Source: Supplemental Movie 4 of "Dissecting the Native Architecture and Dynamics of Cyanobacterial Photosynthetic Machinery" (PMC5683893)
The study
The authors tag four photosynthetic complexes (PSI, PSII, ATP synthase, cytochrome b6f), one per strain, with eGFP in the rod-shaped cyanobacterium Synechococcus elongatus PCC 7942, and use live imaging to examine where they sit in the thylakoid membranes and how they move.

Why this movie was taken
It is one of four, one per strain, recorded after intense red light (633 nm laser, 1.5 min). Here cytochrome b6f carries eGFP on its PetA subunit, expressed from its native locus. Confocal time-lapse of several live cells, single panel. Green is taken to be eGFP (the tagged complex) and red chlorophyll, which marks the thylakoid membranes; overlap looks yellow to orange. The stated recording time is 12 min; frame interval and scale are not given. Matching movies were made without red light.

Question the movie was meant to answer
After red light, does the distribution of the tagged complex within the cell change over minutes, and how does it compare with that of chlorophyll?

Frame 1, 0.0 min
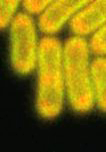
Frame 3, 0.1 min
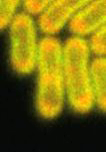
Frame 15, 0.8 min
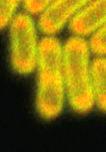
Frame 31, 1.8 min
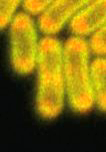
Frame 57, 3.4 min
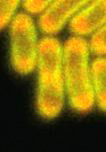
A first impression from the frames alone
Chlorophyll-weighted polar caps grow while b6f does not follow. Seen: caps at essentially every visible pole become brighter and more chlorophyll-weighted, fastest in the first 2 min and then slower. Earlier measurements gave about +6% at 1.8 min and at least +9% by the end, while polar b6f-eGFP stayed level and then faded by about 7%. Inference: a saturating rise confined to the poles is not expected from bleaching, which lowers signal, or from a uniform state transition. PSII mobilised by red light could be collecting at the poles without b6f. Alternatively, phycobilisomes could be released there, or polar PSII could recover from quenching. The last option needs no movement, only a different photochemical state at the poles. Display clipping may exaggerate the apparent plateau. The rise is moderately secure; its cause is open.

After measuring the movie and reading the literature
After red light, red polar caps grow inward
For minutes after a burst of intense red light, the red (chlorophyll-channel) glow at the ends of these cyanobacteria grew on the inner side of the cap at nearly every pole measured, and by more than the tagged cytochrome b6f did at five of six poles.

The first reader saw polar caps turn redder while cytochrome b6f did not follow. The first half holds; the second needs narrowing. Raw red rises 12-23% at the point of greatest gain at six of six poles, with raw b6f changing by -9 to +6%. But b6f also bleaches. Once each channel is divided by its whole-cell mean, inner-cap b6f rises too, clearly at three of six poles, and red leads it at five of six, by only 4-9 points. Clipping holds red down, so the true lead may be larger.

The pixels add that the caps grow on their inner side. The greatest gain lies deeper than the starting red peak at 13 of 13 poles in the b6f, PSI and ATP synthase red-light movies. The PSI movie never clips, so saturation does not explain this. With the whole-cell measure, inner caps gain at 10 of 10 treated poles, nine by at least 7%. None of six untreated b6f poles exceeds +2%, but two untreated PSII poles rise about 4% in a cell that shifts. The effect is thus larger after red light, with one control not quite null. Two more controls were not opened. A simple pole-to-middle ratio fails to separate the groups and rises in one untreated b6f cell.

Growth is not confined to poles: a dividing cell's middle brightens. Nor is it uniformly fast; time constants span 1.75-10.7 min, and clipping flattens the plateau.

The cause is untested. No spectra, lifetimes or z-stacks exist here. Whole-cell red rises 3-7% in five of five other treated cells while some pixels dim, which suggests more emission plus some relocation. The PSII strain speaks both ways. Red and PSII-eGFP changes correlate in every region measured, yet one spot goes from 163 to 219 with PSII-eGFP flat. Inward contraction is a serious rival: the b6f edge retreats at three of three poles. But PSI and ATP synthase do not enter the caps with red. Released antenna fits the inward position, and disconnected phycobilisomes have been seen in this species. I put that at about one in five.

The source reports red-light chlorophyll zones segregated from b6f, and Figure 8G shows redder caps at 12 min without comment. Supplemental Figures 8 and 9 could not be opened, nor could Sarcina 2006, which may hold the time course. What seems new is modest: measured, continuing, inner-side growth after a known response.

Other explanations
Probabilities overlap, since several could act together.

1. PSII gathers in the zones, the published idea (about 30% as main cause). For: positive red/PSII-eGFP correlation in 5 of 5 regions; at (48,93) red 137 to 189, green 84 to 117. Against: at (52,113) green flat at 106; at (56,86) red rises 156 to 203 before green does (74 to 77). One abnormal-looking cell plus one neighbour.

2. Antenna (phycobilisomes) released into polar and mid-cell cytoplasm (about 22%). For: inward position; mid-cell band in one dividing cell; disconnected antenna seen in some S. elongatus cells by lifetime imaging. Against: b6f, a membrane protein, partly follows at 3 poles; 488 nm excites phycobilisomes poorly; no spectra.

3. PSII recovers from quenching in place (about 20%). For: totals rise. Against: cell A's flanks dim.

4. Polar contents or membranes contract inward, carrying both signals (about 25%, may co-occur). For: b6f outer edge retreats 1.0-1.6 px and red 0.4-0.5 px at 3 of 3 poles; b6f inner cap rises. Against: the other tagged complexes do not move in with red: PSI -6.2, -4.1; ATP synthase +1.8, -7.6%.

5. Clipping, focus or drift as whole cause (about 5%). Against: unclipped PSI movie, 3 of 3 poles.

6. Imaging light, not the red flash (about 12%). For: untreated PSII poles +4%. Against: 0 of 6 untreated b6f poles. Equal dose is not stated; control mean red is constant to about 0.1-0.2%, so it may have been intensity-corrected.

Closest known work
Nearest opened: PMC5683893 (source). Same cells, light and Chl zones; Figure 8G displays the redder caps. Left as new: the measured time course, the inner-side position, and comparison across strains and with untreated movies.

PMC1356551 (Sarcina 2006): tried, not in the open collection. Known only through the source and PMC4949578: intense red light makes a fraction of Chl fluorescence mobile, likely PSII, and partly redistributes it into zones in the same species. It may already contain the time course.

PMC4949578 (opened): FtsH2 patches in Synechocystis; suggests the Sarcina zones could be PSII repair zones. No polar Chl time course in the passages read.

PMC8154081 (opened): lifetime imaging of S. elongatus; disconnected phycobilisomes in regions of some cells; state transitions uniform. Not intense red light, no polar growth.

PMC8393233 (opened): high light in Synechocystis; phycobilisome decoupling, distribution becoming more even over hours; opposite spatial trend.

PMC8190092 (opened): PSI becomes more polar during thylakoid formation; different process and time scale.

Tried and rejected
Pole/mid ratio: not usable alone; it barely changes at three treated poles and RISES in untreated b6f cell c (0.941 to 1.018; 0.939 to 0.989, because mid falls) and at untreated PSII pole 1 (0.878 to 0.939). Replaced by the whole-cell-normalised inner cap.
Untreated raw gains up to 12% were found at three b6f poles, but at 0-2 px, on the outer edge.
In-cell unevenness of red: treated 0.106 to 0.129, 0.139 to 0.157, 0.122 to 0.164; untreated also up slightly, 0.113 to 0.118 and 0.135 to 0.141.
'b6f does not follow': rejected in strict form.
Poles as only site: rejected.
Uniform gain or uniform state transition: rejected for cell A, where flanks fall as caps rise.
Pure relocation and simple PSII co-movement: neither excluded.
Gain deeper than the GFP rim: claimed for b6f poles only, as the GFP peak is patchy in other strains.
The last tenth of the PSI movie was dropped because a frame corner is cut off.

